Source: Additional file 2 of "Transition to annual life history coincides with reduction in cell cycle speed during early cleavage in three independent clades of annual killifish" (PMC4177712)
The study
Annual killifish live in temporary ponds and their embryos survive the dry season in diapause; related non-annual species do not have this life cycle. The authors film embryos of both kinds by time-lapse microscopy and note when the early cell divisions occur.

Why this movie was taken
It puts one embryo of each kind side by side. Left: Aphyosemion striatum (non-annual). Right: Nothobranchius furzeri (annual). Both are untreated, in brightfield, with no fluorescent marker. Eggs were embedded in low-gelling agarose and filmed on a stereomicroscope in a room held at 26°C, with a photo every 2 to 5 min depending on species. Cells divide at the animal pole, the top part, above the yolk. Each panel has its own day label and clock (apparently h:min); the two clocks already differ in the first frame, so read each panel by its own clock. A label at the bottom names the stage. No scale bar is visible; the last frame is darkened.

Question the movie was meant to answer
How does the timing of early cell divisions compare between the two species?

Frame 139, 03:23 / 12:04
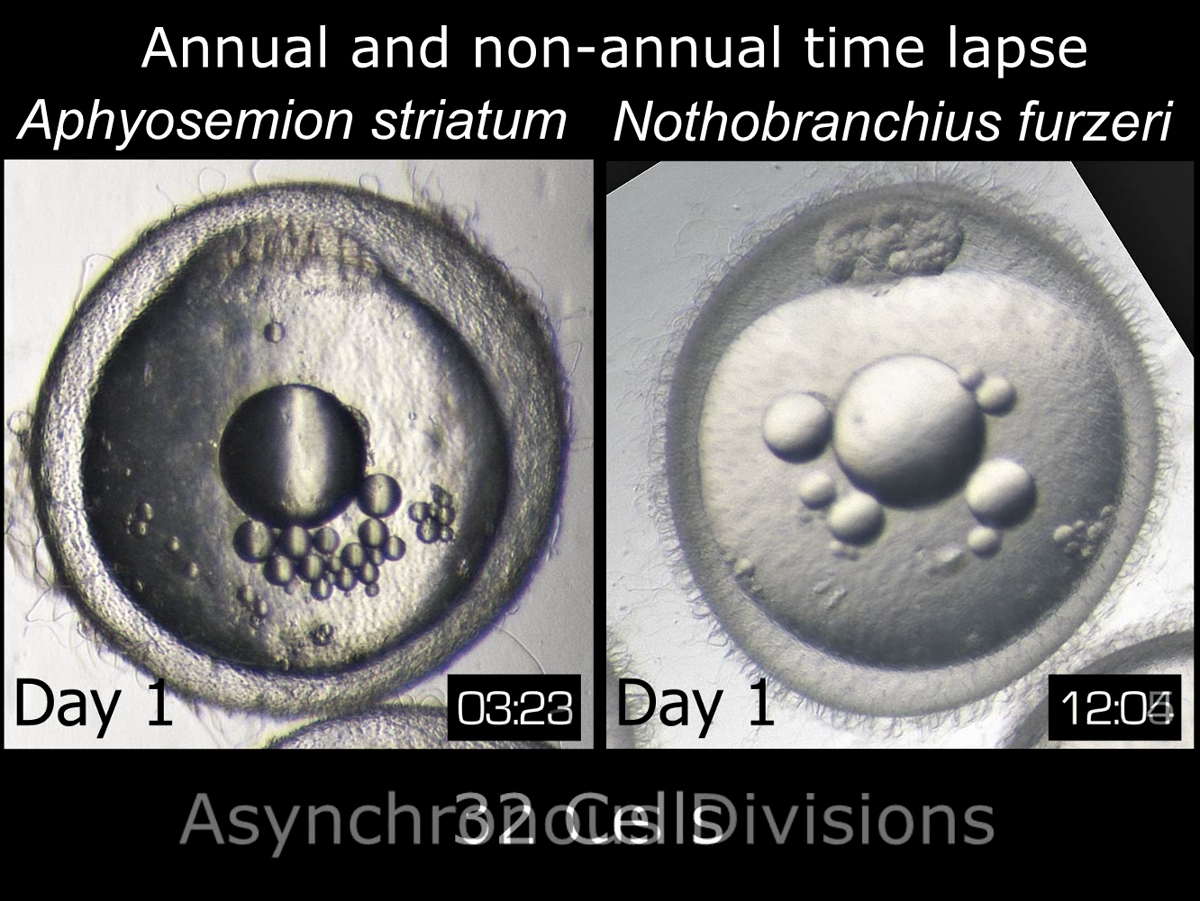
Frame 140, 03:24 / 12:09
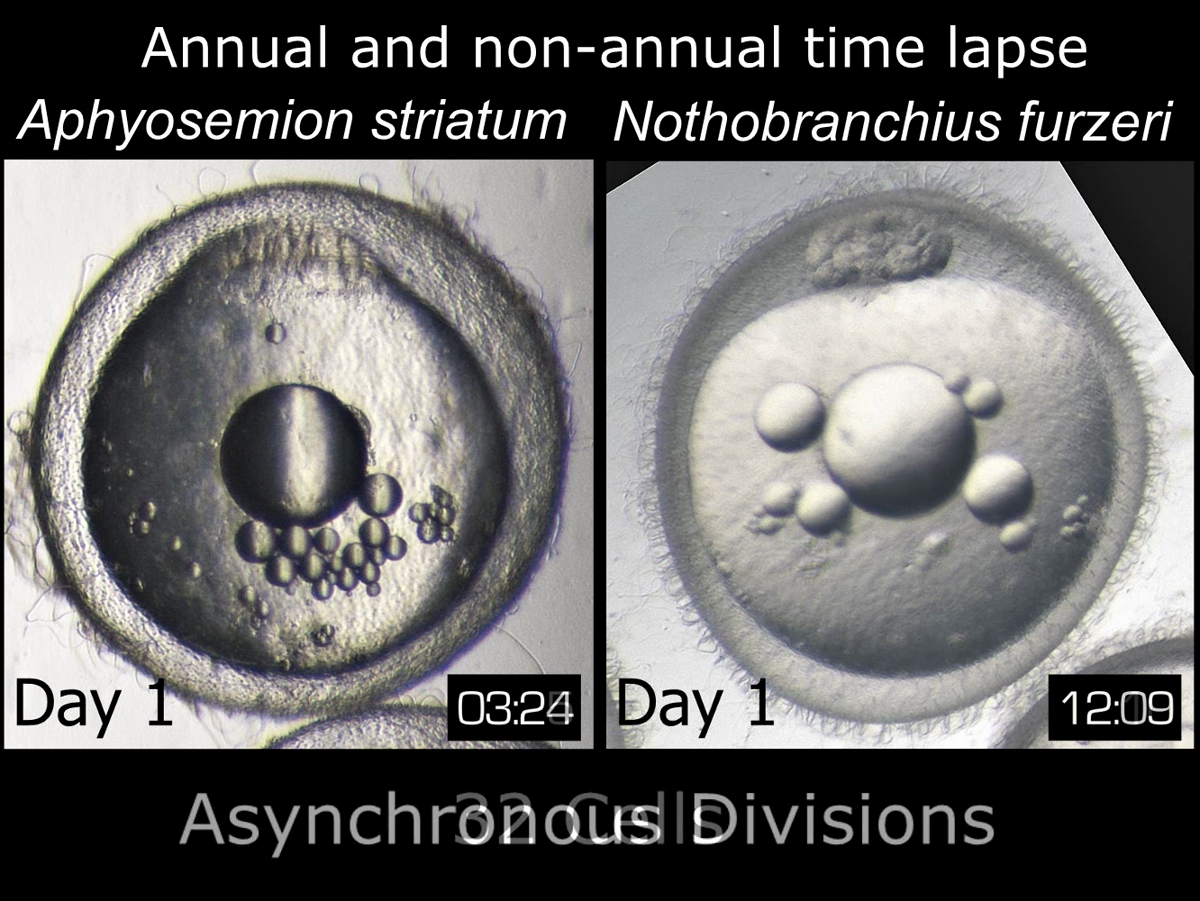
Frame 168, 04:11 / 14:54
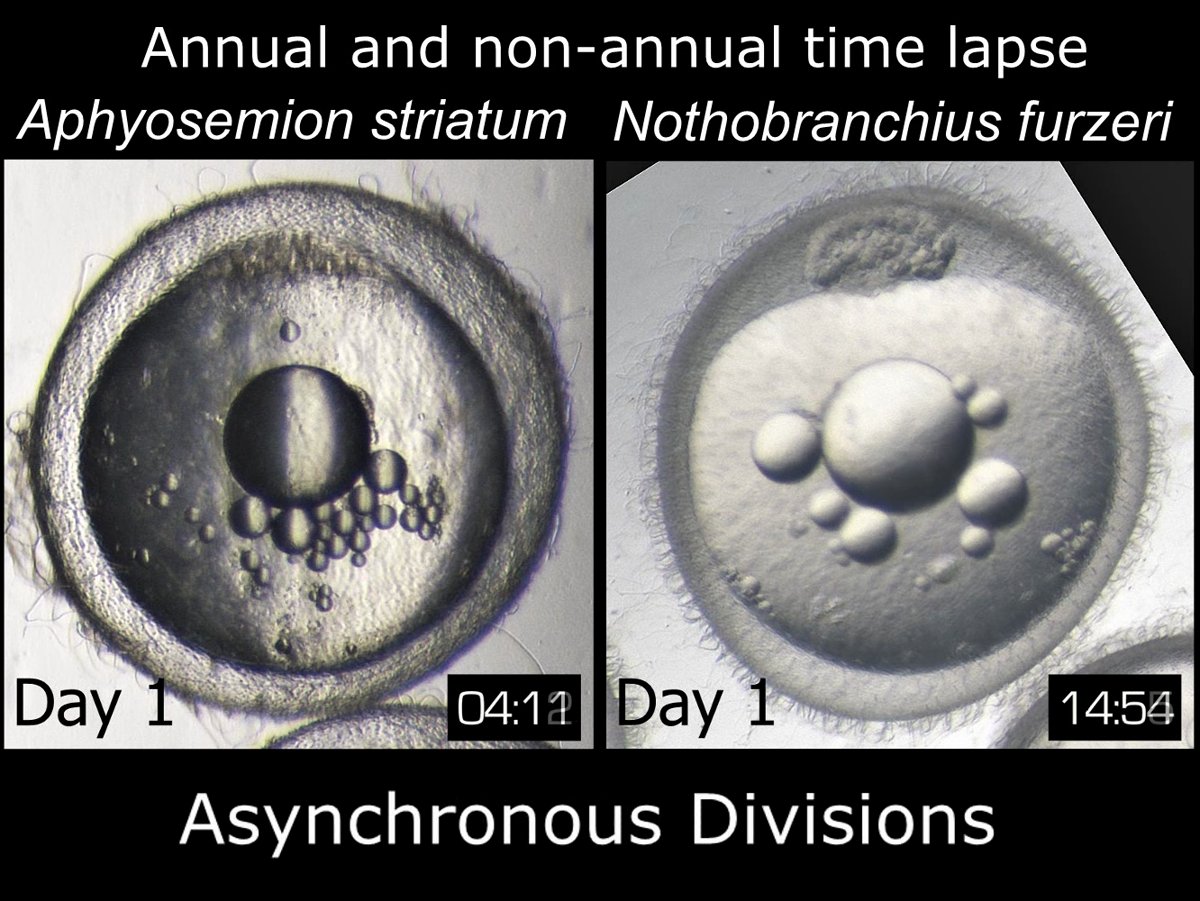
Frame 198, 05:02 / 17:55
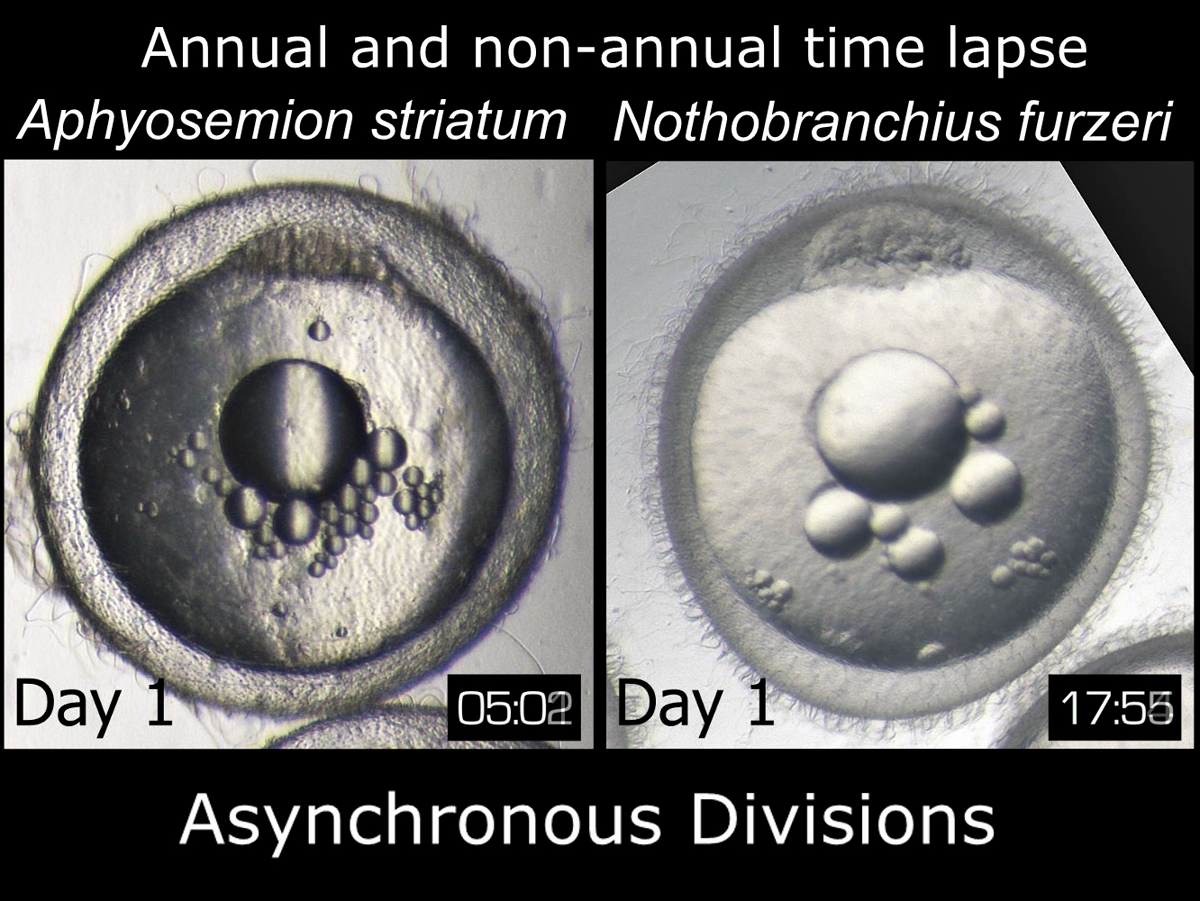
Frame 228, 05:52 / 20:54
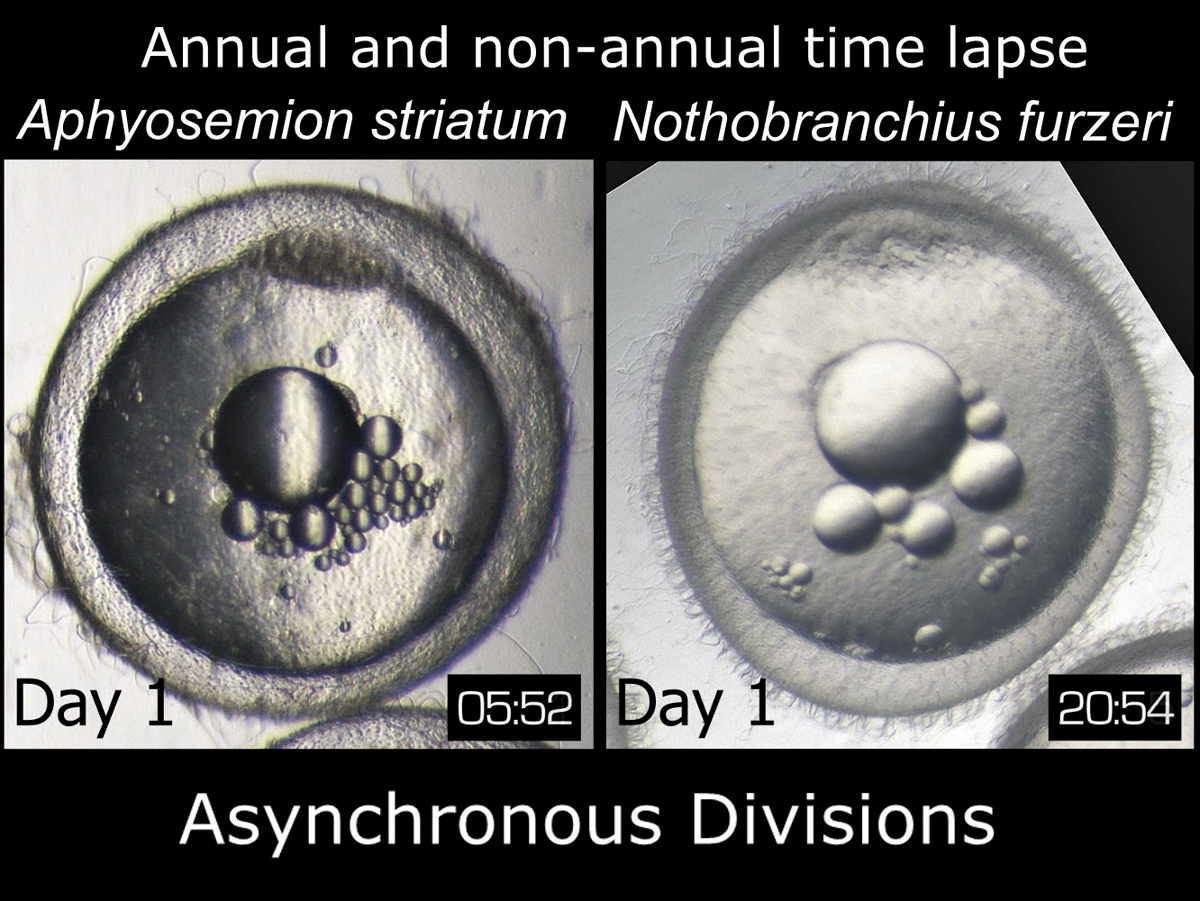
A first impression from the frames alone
The late blastoderm narrows, sinks into the yolk and comes to lie off its earlier axis. Seen: at 03:23 the cap is wide and shallow over a tapered yolk. By 05:17-05:50 it is a denser beaded lens displaced to one side, with its underside bowed into the yolk. At 06:33 it is a narrow mound on that side. Early rounds deform mainly the yolk; later rounds deform mainly the blastoderm. Inference: rising cohesion or contractility could compact the cells, a one-sided contraction of the yolk cortex could push them, or the egg could have rolled. A blastoderm that narrows before it spreads is unexpected, and the side shift might be an early asymmetry.

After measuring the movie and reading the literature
Fish embryo cap narrows, thickens and pulses
In the one non-annual killifish embryo filmed, the cap of cells on the yolk looks about a quarter narrower and also thicker after roughly two hours, on top of a bulging rhythm of about 40 minutes, while its sideways shift is probably mostly the embryo rolling inside its shell.

What could not be tested comes first. There is one Aphyosemion striatum embryo, seen in two dimensions; cap widths are single eye readings; no three-dimensional or global rigid-rotation fit was made.

In this embryo the cap of cells changes from a broad shallow sheet to a narrower, thicker lens. The chorion moves no more than about 3 pixels. Against it, width falls from about 185-200 to about 150 pixels and thickness rises from about 45 to 65, so little volume change is needed. Tilt of a round disc would keep its long axis, so tilt alone does not explain this, although a spinning non-round disc could. The narrowing fills only part of the window: width fell in 2 of 4 bulge-to-bulge steps, between about 4:20 and 6:12, and was flat before and after.

Two parts of the original description need correction. First, the dome bulges and relaxes about every 40 minutes. The 'narrow mound' at 06:33 forms within six frames as a bulge begins, and then the panel freezes, so it exaggerates the trend. The first five flank minima lie close to the five division times in Figure 2, which suggests division rounds drive the rhythm. Against a strict match, later pulses are 35-47 minutes apart while the paper gives a 28-minute doubling time, and divisions were not counted. The claimed switch from yolk to blastoderm deformation is not supported.

Second, the shift to one side is probably mostly a roll. Four of five texture patches turn clockwise by about 7-15 degrees, as do three of four streaks by 7-10; the cap's centre moves 6-9. The contents also jump between frames 154 and 155 while the chorion stays still. Against this, one patch and one streak stay put, three of the moving patches tracked poorly, and droplets share no common angle. A small true displacement is not excluded. Nothing supports an early body axis.

The other two movies contain only Nothobranchius furzeri, whose cap flattens and widens late by eye; they cannot test repetition.

The paper does not discuss cap shape. Figure 4 skips to a broad cap at 11 hours in another embryo, and shows a compact Rivulus lens. Figures 3 and 5, division-time plots, were read only by caption. A killifish staging paper describes a compact mass before flattening, and zebrafish work ties division rounds to blastoderm mechanics. The likeliest verdict is an ordinary blastula stage with an unusually clear rhythm. More embryos filmed through 6-11 hours, in three dimensions, would settle it.

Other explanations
A. Tilt of a disc toward or away from the viewer: explains the bowed lower edge and part of the apparent depth. Against: tilt keeps the long axis of a round disc. A non-round disc that spins could look narrower; not tested. About 20%.
B. One-sided yolk-cortex contraction pushing the cap: fits the left margin (-22 to -10 degrees) moving more than the right (+22 to +28). Against: narrowing plus clockwise roll predicts the same inequality. Not excluded; about 15%.
C. Early embryonic axis: no evidence; the movie stops before an axis; under 3%.
D. Camera drift or splice: chorion within 3 px; jumps at f155 and f200, but width also falls from f201 onward (f214-240). Rejected as main cause.
E. Imaging stress or an abnormal embryo: not excludable at n=1; about 15%.

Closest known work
Nearest opened paper: PMC13770691 (passages; Tlaloc hildebrandi killifish staging). Same: compact multi-tiered cell mass before spreading, synchrony less apparent after 32 cells. Differs: no width decrease or pulses in the passages read; it stresses flattening from 8 hpf. What is left as new: measured narrowing with thickening and a visible rhythm after the 'asynchronous' label, in one A. striatum embryo.
PMC4177712 (source, opened): similar static lens in Rivulus, unremarked.
PMC8055543 (opened, passages; zebrafish): metasynchronous division rounds change blastoderm cell contacts and viscosity. Differs: loosening at spreading onset, not narrowing.
PMC5364273 (abstract only): doming, the opposite later step. PMC3131289 (abstract only): early asynchrony in medaka.
Memory only, not tested: contraction of the external yolk syncytial layer before epiboly in Fundulus, and the high mounded blastula of zebrafish staging.

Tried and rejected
Colour-ratio segmentation did not isolate the cap, so widths are eye readings. Window cross-correlation failed with a library error, replaced by template tracking. Oil droplets rejected as roll markers: they float and gather independently, so the first reader's droplet test cannot decide. Splice and camera drift rejected as cause. Dome-height measure unreliable for the bright early cap before about f150. Ratchet-per-cycle reading dropped after counting steps (2 of 4). Library searches found no paper measuring this.

